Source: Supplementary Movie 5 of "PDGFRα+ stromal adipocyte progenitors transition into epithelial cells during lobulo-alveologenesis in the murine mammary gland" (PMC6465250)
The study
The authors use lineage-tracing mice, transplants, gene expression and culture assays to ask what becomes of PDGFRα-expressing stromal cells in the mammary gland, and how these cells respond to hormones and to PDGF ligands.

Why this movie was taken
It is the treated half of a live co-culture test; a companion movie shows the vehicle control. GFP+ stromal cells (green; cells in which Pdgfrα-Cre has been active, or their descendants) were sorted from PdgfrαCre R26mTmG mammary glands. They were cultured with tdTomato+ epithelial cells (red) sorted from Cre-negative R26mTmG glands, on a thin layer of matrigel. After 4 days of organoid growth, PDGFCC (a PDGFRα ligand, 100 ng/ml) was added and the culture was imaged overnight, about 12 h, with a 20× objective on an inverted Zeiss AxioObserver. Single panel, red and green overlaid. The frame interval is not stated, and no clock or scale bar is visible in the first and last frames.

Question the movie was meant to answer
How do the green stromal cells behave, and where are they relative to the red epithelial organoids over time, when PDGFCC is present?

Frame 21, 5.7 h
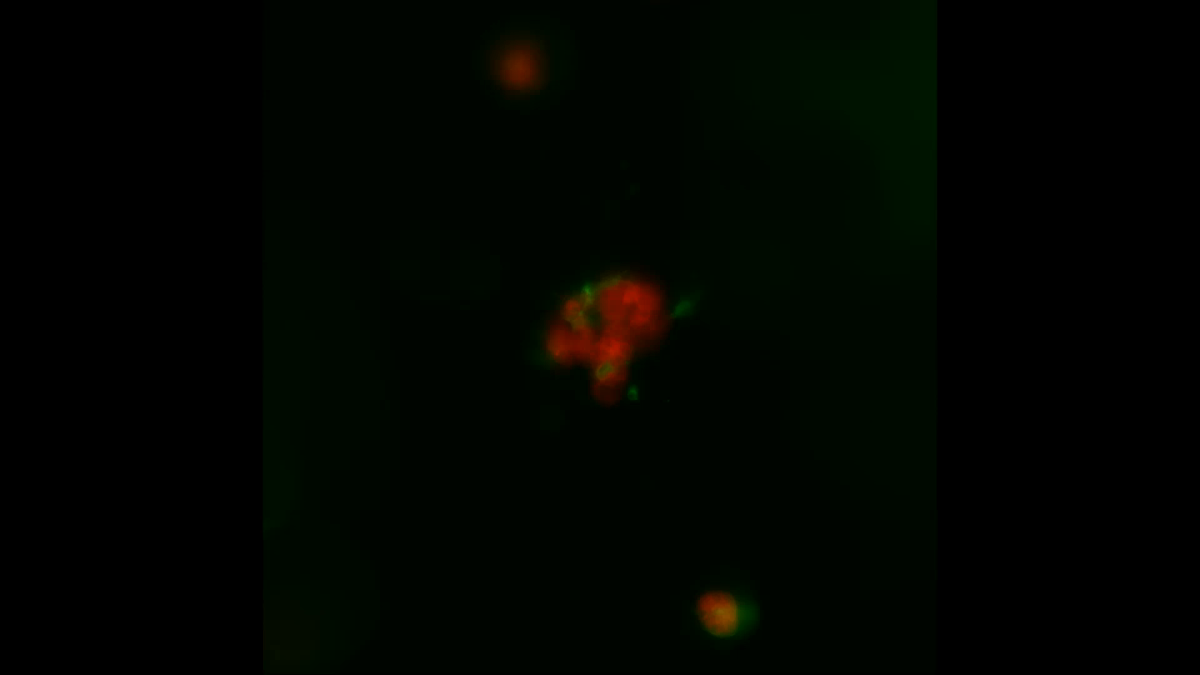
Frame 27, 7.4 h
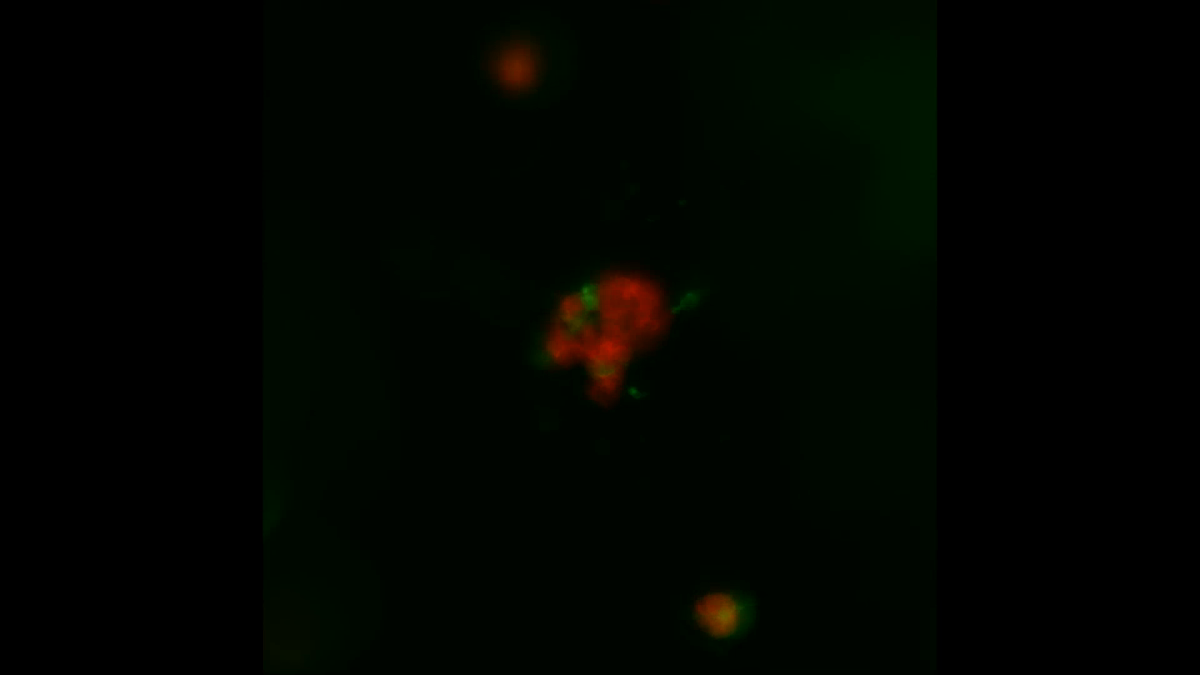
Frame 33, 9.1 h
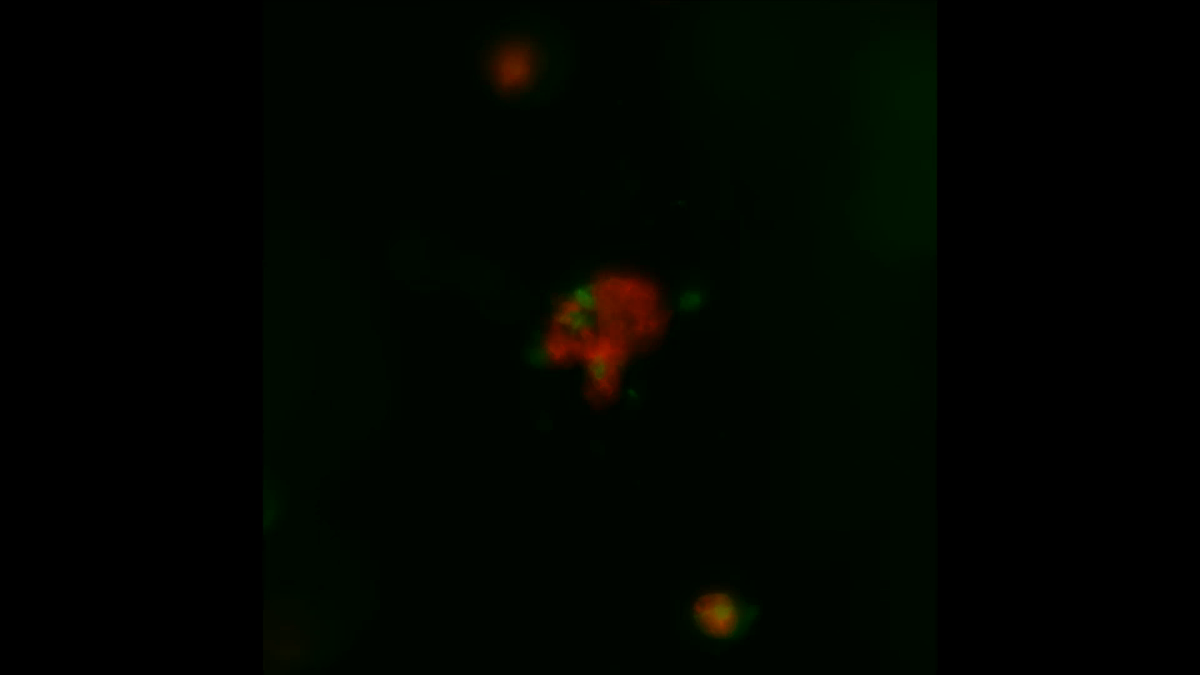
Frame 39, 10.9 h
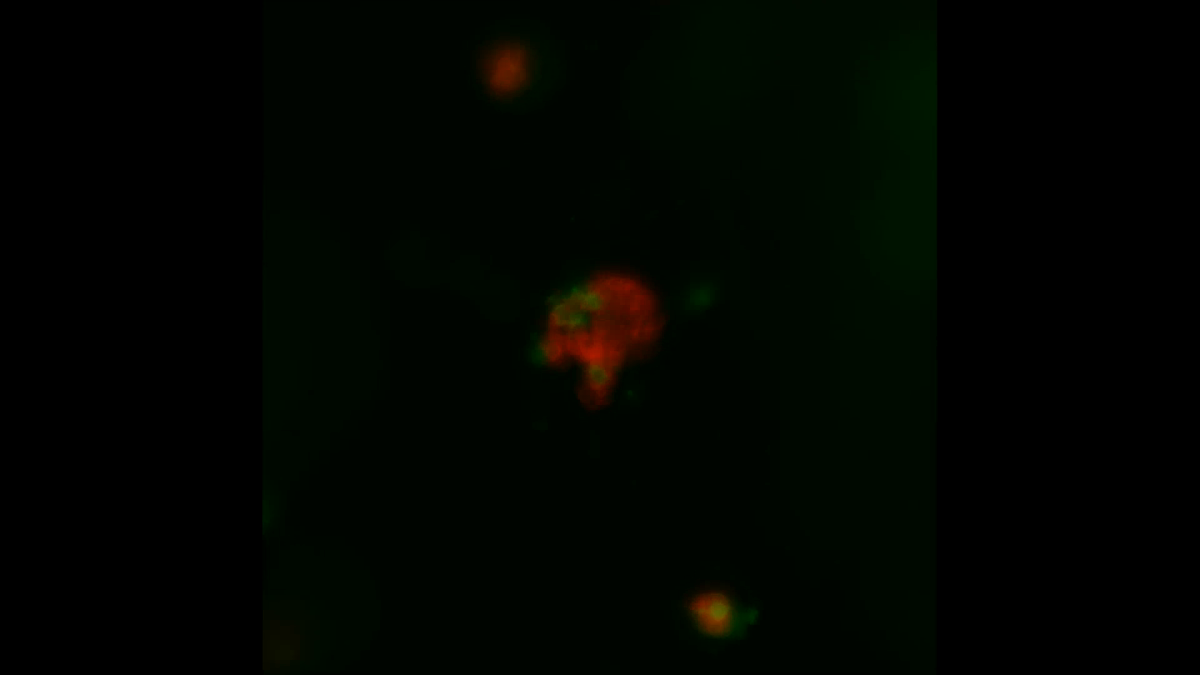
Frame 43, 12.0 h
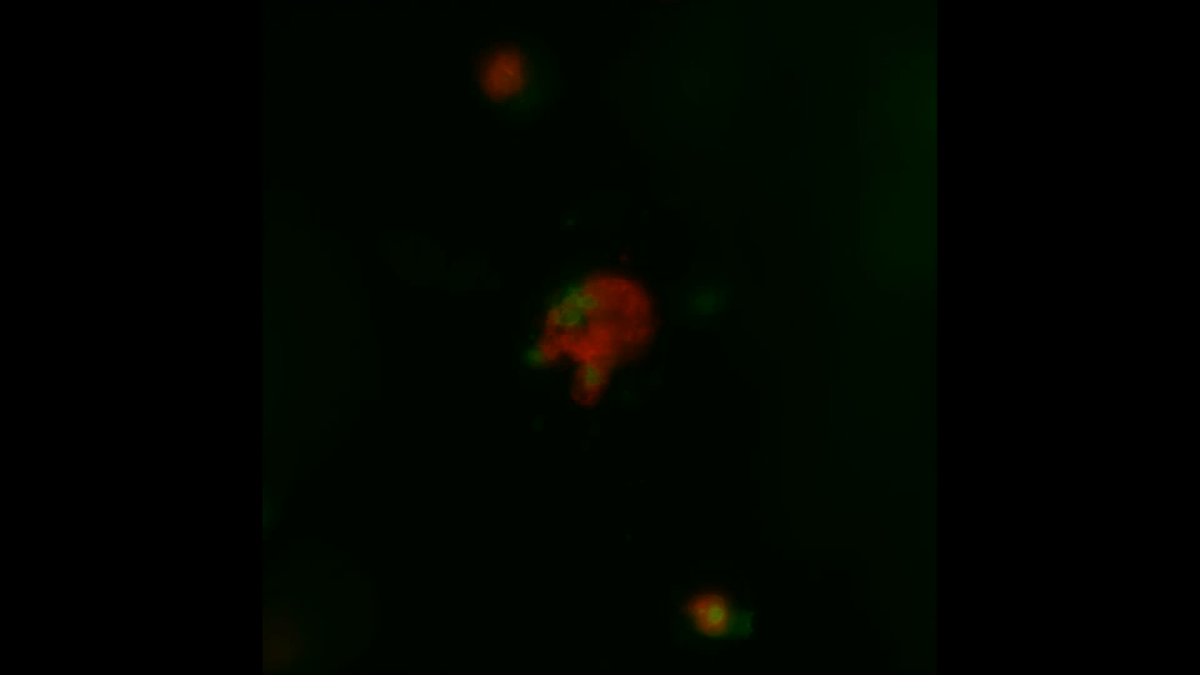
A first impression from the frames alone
Stromal cells gather beside, then occupy, a gap that was already poor in tdTomato. Frames: by about 4 h a dark gap with little tdTomato separates the left and right lobes, and GFP lies at its mouth and along its left side. From about 8.6 h the GFP bodies enlarge there. From about 10.3-10.6 h they meet as a cluster of ring-like outlines, and the gap is much less distinct by 12 h. The order, gap first and GFP later, is not drawn out in the notes. Inference: stromal cells may enter the organoid by filling an existing cleft or fold rather than by forcing epithelial junctions apart. That would make epithelial shape the gate for incorporation, with PDGF-CC perhaps supplying only motility. It would also produce weak tdTomato at GFP sites without true intercalation. Widefield imaging cannot tell a filled external fold from entry beneath the basement membrane.

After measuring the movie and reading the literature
Stromal cells sit beside, not in, organoid cleft
In the one clefted mouse mammary organoid filmed with PDGF-CC, green connective-tissue cells gather at the mouth and on one bank of a cleft that was there almost from the start, but the dark core of the cleft stays mostly unfilled and much of the green ends up where red epithelium used to be bright.

What could not be tested comes first: the film has no depth, no basement-membrane or junction label, and only one clefted organoid, so whether stromal cells enter, fill a fold or lie over it stays open.

The first reader proposed that stromal cells gather beside a tdTomato-poor gap and later fill it, making organoid shape the gate for entry. The gap is real in this 1 of 1 clefted organoid. It is visible within the first hour, earlier than stated, and deepens by about 5 h. GFP sits at its mouth from the first frame, on its left bank soon after, and ends as a cluster of ring-like outlines.

The filling is not borne out beyond the mouth. After drift correction, GFP in the gap shows no trend, apart from a small late rise at its centre, and the trough's red minimum persists to the end. The gap fades to the eye mainly because the right lobe dims and GFP spreads over the mouth. The lower GFP cluster lies on the inner left lobe, bright red early, whose red falls from about 1.1-1.2 to 0.6 of the right lobe between roughly 4 and 7 h. Below the mouth only about a tenth of late GFP pixels were gap-like at the start; over the whole region the share is 22-40% against 21-22% expected, a weak point in the first reader's favour.

A further test shows that early-bright left-lobe pixels lost more red under GFP than beside it in 4 of 4 time windows. That fits true intercalation. Against it, red and GFP do not co-vary from frame to frame or after detrending, GFP-free left lobe dims too, and the second GFP site, in the lower branch, shows no progressive loss. Focus also changes over these hours. I therefore hold cells resting on the fold's bank at about 0.5 and intercalation at 0.25.

The shape gate needs clefted and smooth organoids compared in both arms. The one small smooth organoid here has GFP over it without a cleft, but its red is undiminished, so overlay is likely. The vehicle organoid is a sphere with rim GFP, so shape and treatment are confounded.

The paper's Fig. 7h marks this same GFP as movement into organoids, without discussing the gap; its model figure has no fold-gated entry. The nearest opened work shows fibroblasts in lasting contact with mammary organoids and looping branch necks, so a fold-dwelling fibroblast is ordinary. What remains new is a single-organoid description, not a mechanism.

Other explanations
1) Cleft filling with shape as gate (first reader). For: GFP at the mouth; GFP spreads over it at frames 36-43; up to 40% gap-like new pixels at one threshold; left-lobe red starts to fall (16-18) before GFP peaks (23). Against: trough core stays GFP-poor; most lower GFP lies on formerly bright pixels. The gate needs clefted versus smooth organoids: the 1 smooth organoid in this movie (solidity 0.95-0.97) has its GFP peak move from about 1.0 radius (frames 4, 12) to 0.1-0.3 (19-38) without a cleft; but frame 1 already reads 0.12 and red is not reduced there, so overlay is likely and it neither proves entry nor settles the gate. Probability 0.1.
2) True intercalation displacing epithelial cells (authors' implied reading). For: red loss greater under GFP than beside it, 4 of 4 windows; central red node stays about 130 while this falls. Against: no frame-to-frame or detrended coupling; no progressive loss at the second GFP site; GFP-free left lobe also dims. Probability 0.25.
3) Focus or depth only. For: frame 1 defocused; red sharpness 7.1 (frame 16), 11.6 (23), 6.1 (42) tracks trough deepening and fading. Against: red loss is local and GFP-matched; the trough persists through the focus changes. As sole cause 0.15; as contributor, likely.

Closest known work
Nearest: PMC10805323 (opened at matching passages): GFP fibroblasts with tdTomato mammary organoids in time-lapse; early lasting contact, contractile loops at branch necks, and speculation that fibroblasts initiate clefts. Same: fibroblasts held at folds outside the epithelium. Differs: no PDGF-CC, branching over days, fibroblast makes cleft rather than cleft admits fibroblast. What is left as new: only a description of one PDGF-CC-treated organoid in which red dims under GFP on the bank of an early cleft. PMC6465250 (source, opened): the same cells described as moving into organoids; no cleft. PMC2963794 (opened at matching passages): mesenchymal stellate cells enter fly renal tubule as epithelial contacts loosen; different organism, no pre-existing cleft. PMC9873258, PMC6565923 (abstracts only): mesenchyme-to-epithelium contribution in endometrium and prostate.

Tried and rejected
Right-lobe and left-lobe registration: same numbers, so in-plane drift is not the cause; rotation in depth is not excluded. Back-tracing new GFP pixels at 3 thresholds and 4 windows: gap-like share 22-40% against base 21-22%, not robust. Lag test: level correlation is broad (-0.72 at GFP one step earlier, -0.66 at zero, -0.55 at five later) and vanishes on detrending, so no order or cause can be claimed. Gap red-GFP correlation is positive (0.68), opposite to displacement, probably shared haze (inference). Second GFP site in the lower branch: red at the GFP peak 0.8-1.05 of branch mean apart from one 0.6-0.7 reading at frame 6, no trend. No literature hit on stromal entry through pre-existing clefts of mammary organoids; limited search.

